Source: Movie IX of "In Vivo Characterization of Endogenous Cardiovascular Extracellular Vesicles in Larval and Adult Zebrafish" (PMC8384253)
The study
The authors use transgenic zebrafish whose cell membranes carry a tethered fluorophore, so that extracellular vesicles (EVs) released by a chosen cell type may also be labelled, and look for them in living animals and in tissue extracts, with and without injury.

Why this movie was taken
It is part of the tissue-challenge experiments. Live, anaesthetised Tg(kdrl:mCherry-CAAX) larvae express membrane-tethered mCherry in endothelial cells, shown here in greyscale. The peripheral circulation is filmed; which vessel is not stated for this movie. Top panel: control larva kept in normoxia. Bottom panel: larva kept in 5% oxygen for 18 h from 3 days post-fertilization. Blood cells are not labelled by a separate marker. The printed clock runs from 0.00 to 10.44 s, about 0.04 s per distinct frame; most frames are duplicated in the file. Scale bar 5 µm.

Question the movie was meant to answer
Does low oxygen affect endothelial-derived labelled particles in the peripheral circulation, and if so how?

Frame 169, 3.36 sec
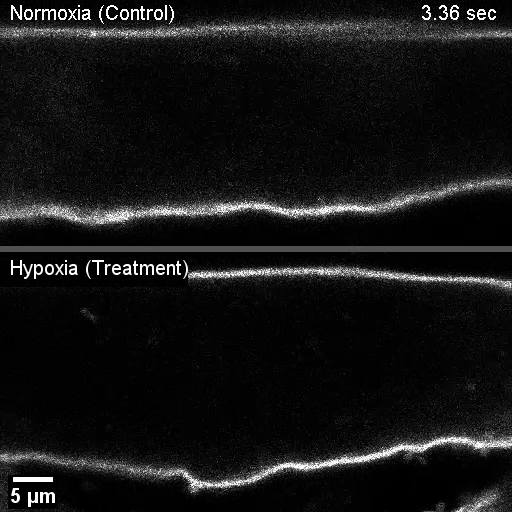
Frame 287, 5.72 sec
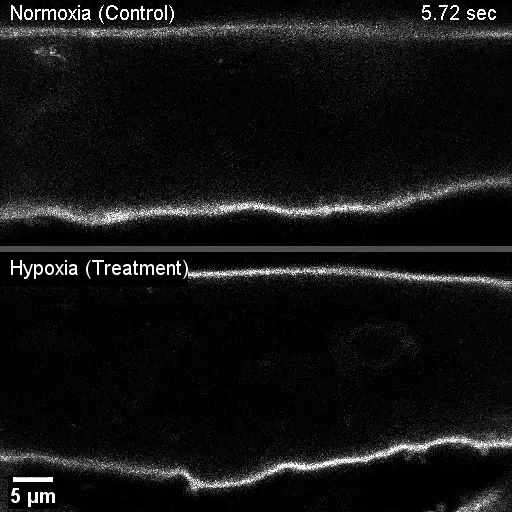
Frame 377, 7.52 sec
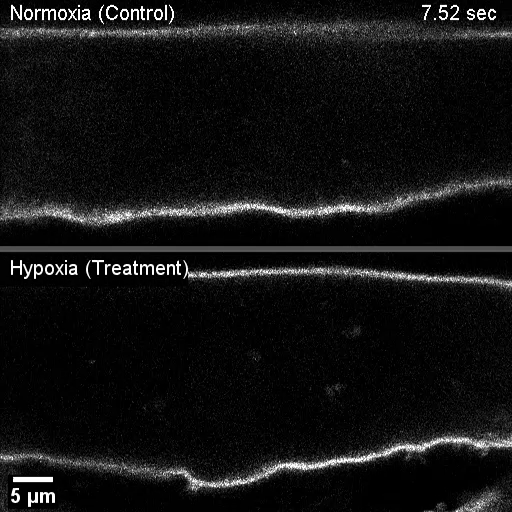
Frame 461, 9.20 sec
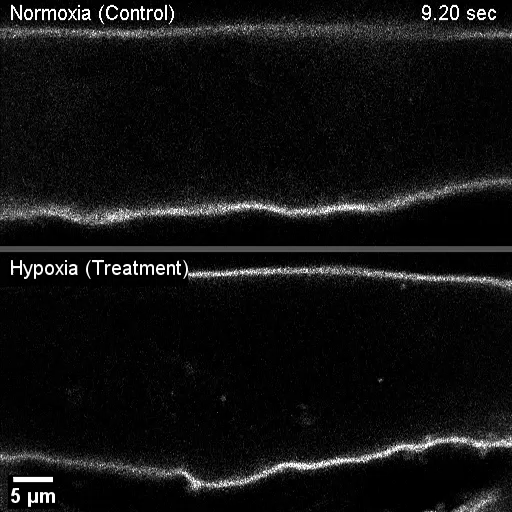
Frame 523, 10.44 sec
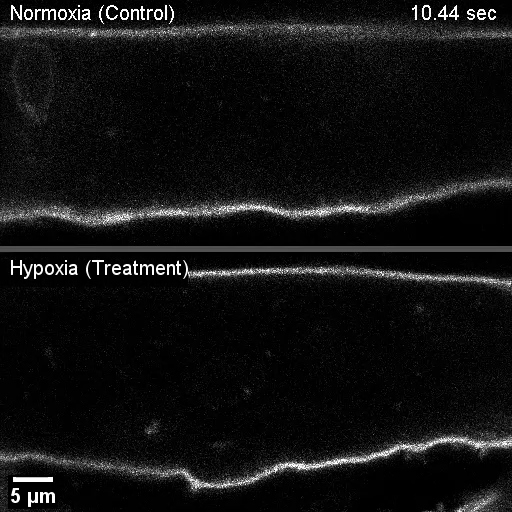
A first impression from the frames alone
A distinct class of compact bodies brighter than the endothelial wall. Most hypoxic specks are dim and soft, but a few compact bodies about 1-3 µm across equal or exceed the wall in brightness, without a visible dark centre. A thin vesicle bounded by one mCherry-CAAX membrane should be rim-labelled and is unlikely to outshine the wall sectioned edge-on. These bodies may instead hold packed membrane: apoptotic bodies, ejected endolysosomal cargo, or small kdrl-derived cell fragments. That would mean at least two populations are being called EVs. None this large and solid stands out in the normoxic sheets. Saturation and a mitotic or apoptotic cell remain possible.

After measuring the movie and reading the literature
Bright micron-sized bodies in hypoxic fish blood
Four bright, compact bodies picked out in an oxygen-starved fish's bloodstream are real moving objects, but they are the bright end of a continuous range, at least one similar body passes in the normal-oxygen fish, and vesicles of similar size shed by blood-vessel cells were already described in zebrafish in 2024.

The tests that would identify these bodies (phosphatidylserine, DNA, acidity, unsaturated data, brightfield) cannot be run on this movie. What can be checked is whether they exist, how bright and wide they are, and whether normoxia lacks them.

They exist: 4 of 4 named bodies travel with the blood over several frames. On screen 3 of 4 outshine almost all of the hypoxic wall (peaks 241-255; wall median 179, 95th percentile 222 on the brighter side); the frame 15 body (214) does not. Bodies and wall both clip, and the static wall loses about 28% by bleaching, so the true ratio is unknown.

Two parts of the claim fail. The bodies are not shown to be a separate class: size and intensity form one cloud without a gap. Mixture fits do prefer several components, but on clipped, thresholded values. And normoxia is not free of them: one clean 2.2 um body passes at 221-222, with less clean ones at 105 and 380-382. In Movie IV an isolated compact body occurs in normoxia, but below wall brightness. Bright isolated track fragments are 14 of 590 in hypoxia and 2 of 201 in normoxia, the two being one body. With one larva each, and a blurrier normoxic wall, this says nothing firm about hypoxia.

What are they? Frames 15 and 373 are about 1 um wide at half maximum, close to the apparent wall, so blur plus clipping may explain them. Frames 330 and 403 are about 1.8 and 2.6 um and are too broad for blurred submicron vesicles, though 403 may be the cap of a bright cell going out of focus. No labelled cell surrounds the bodies in 3 of 6 tested; two lie too near the wall, and 403's blur overlaps the single faint-cell control. Cells with bright puncta and one saturated cell pass in the same panel, so both cell fragments and puncta in unlabelled cells are plausible. I favour large EVs or fragments for the larger bodies at about even odds; origin and contents are untested.

The source pools all particles in Supplemental Figure VI and argues that those seen live are small vesicles enlarged by imaging. Its preparations were spun at 10,000 g and filtered at 0.8-1.0 um, which would discard micron bodies; that is my inference. A 2024 paper already describes circulating kdrl-mCherry EVs of about 2.4 um in 3-day zebrafish, about half with active caspase. That several kinds of object are counted together is a reasonable idea, but large endothelial EVs are in print. Only a selective effect of hypoxia on them would be new, and this movie cannot show it.

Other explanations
(1) Bright endolysosome-like puncta inside unlabelled or very faint blood cells, about 25%. For: cells at 127, 245, 279, 434 carry similar puncta; Movie IV bright clusters lie on brightfield cells; red proteins persist in lysosomes (abstract-level lead). Against: no halo in 3 of 6 bodies where the test is clean, with one positive control. Not excluded without brightfield. (2) Off-plane cap of a small bright cell: about 40% for the 402-409 body alone (soft edge, progressive defocus), under 10% for 371-374. (3) Submicron EVs or aggregates enlarged by blur and clipping, the authors' reading: about 15% for the larger bodies; plausible for 15 and 373 (half-widths near the wall's). Against for 330 and 403: much broader than the dim specks (median thresholded diameter 0.8 um). (4) Artefact such as duplicated frames, compression or gain: under 2% for existence of the bodies. The hypoxia excess is a separate matter: poorer normoxic focus could contribute. (5) Expelled endolysosomal cargo: possible; nothing here separates it from fragments.

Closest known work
Nearest: PMC11496675 (opened, passages read), Nat Commun 2024: large endothelial EVs in mice (~3 um) and circulating in kdrl-mCherry zebrafish at 72 hpf (~2.4 um; phosphatidylserine, mitochondria, active caspase 3/7). Same: species, promoter, nearby stage, circulation, size range. Different: the challenge in the passages read is leukaemia in mice, not hypoxia; no wall-brightness comparison found. Left as new: only a possible selective rise of large bodies in hypoxia, which is not shown here. PMC8384253 (source, opened): same material, counts pooled. Not opened, abstract only: PMC6031709 (endothelial apoptosis in larval brain vessel pruning), PMC5571516 (hypoxia-related disease and endothelial microparticles), PMC3931630 and PMC10085801 (red proteins and lysosomes).

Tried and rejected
Duplicate-frame artefact: rejected. Different display gain: not supported at mid grey levels, slight mismatch at the lowest. Hidden faint cell: not seen in 3 clean cases, inconclusive in 3 others. Two clean populations: BIC prefers several components, but no gap and clipped data. The counter splits tracks, drops bodies with near neighbours and may include noise at low threshold. Movie IV was decoded every fourth frame and contains arrows and stills, so no rate was taken. Not run: significance test across larvae (one per condition), any marker test.

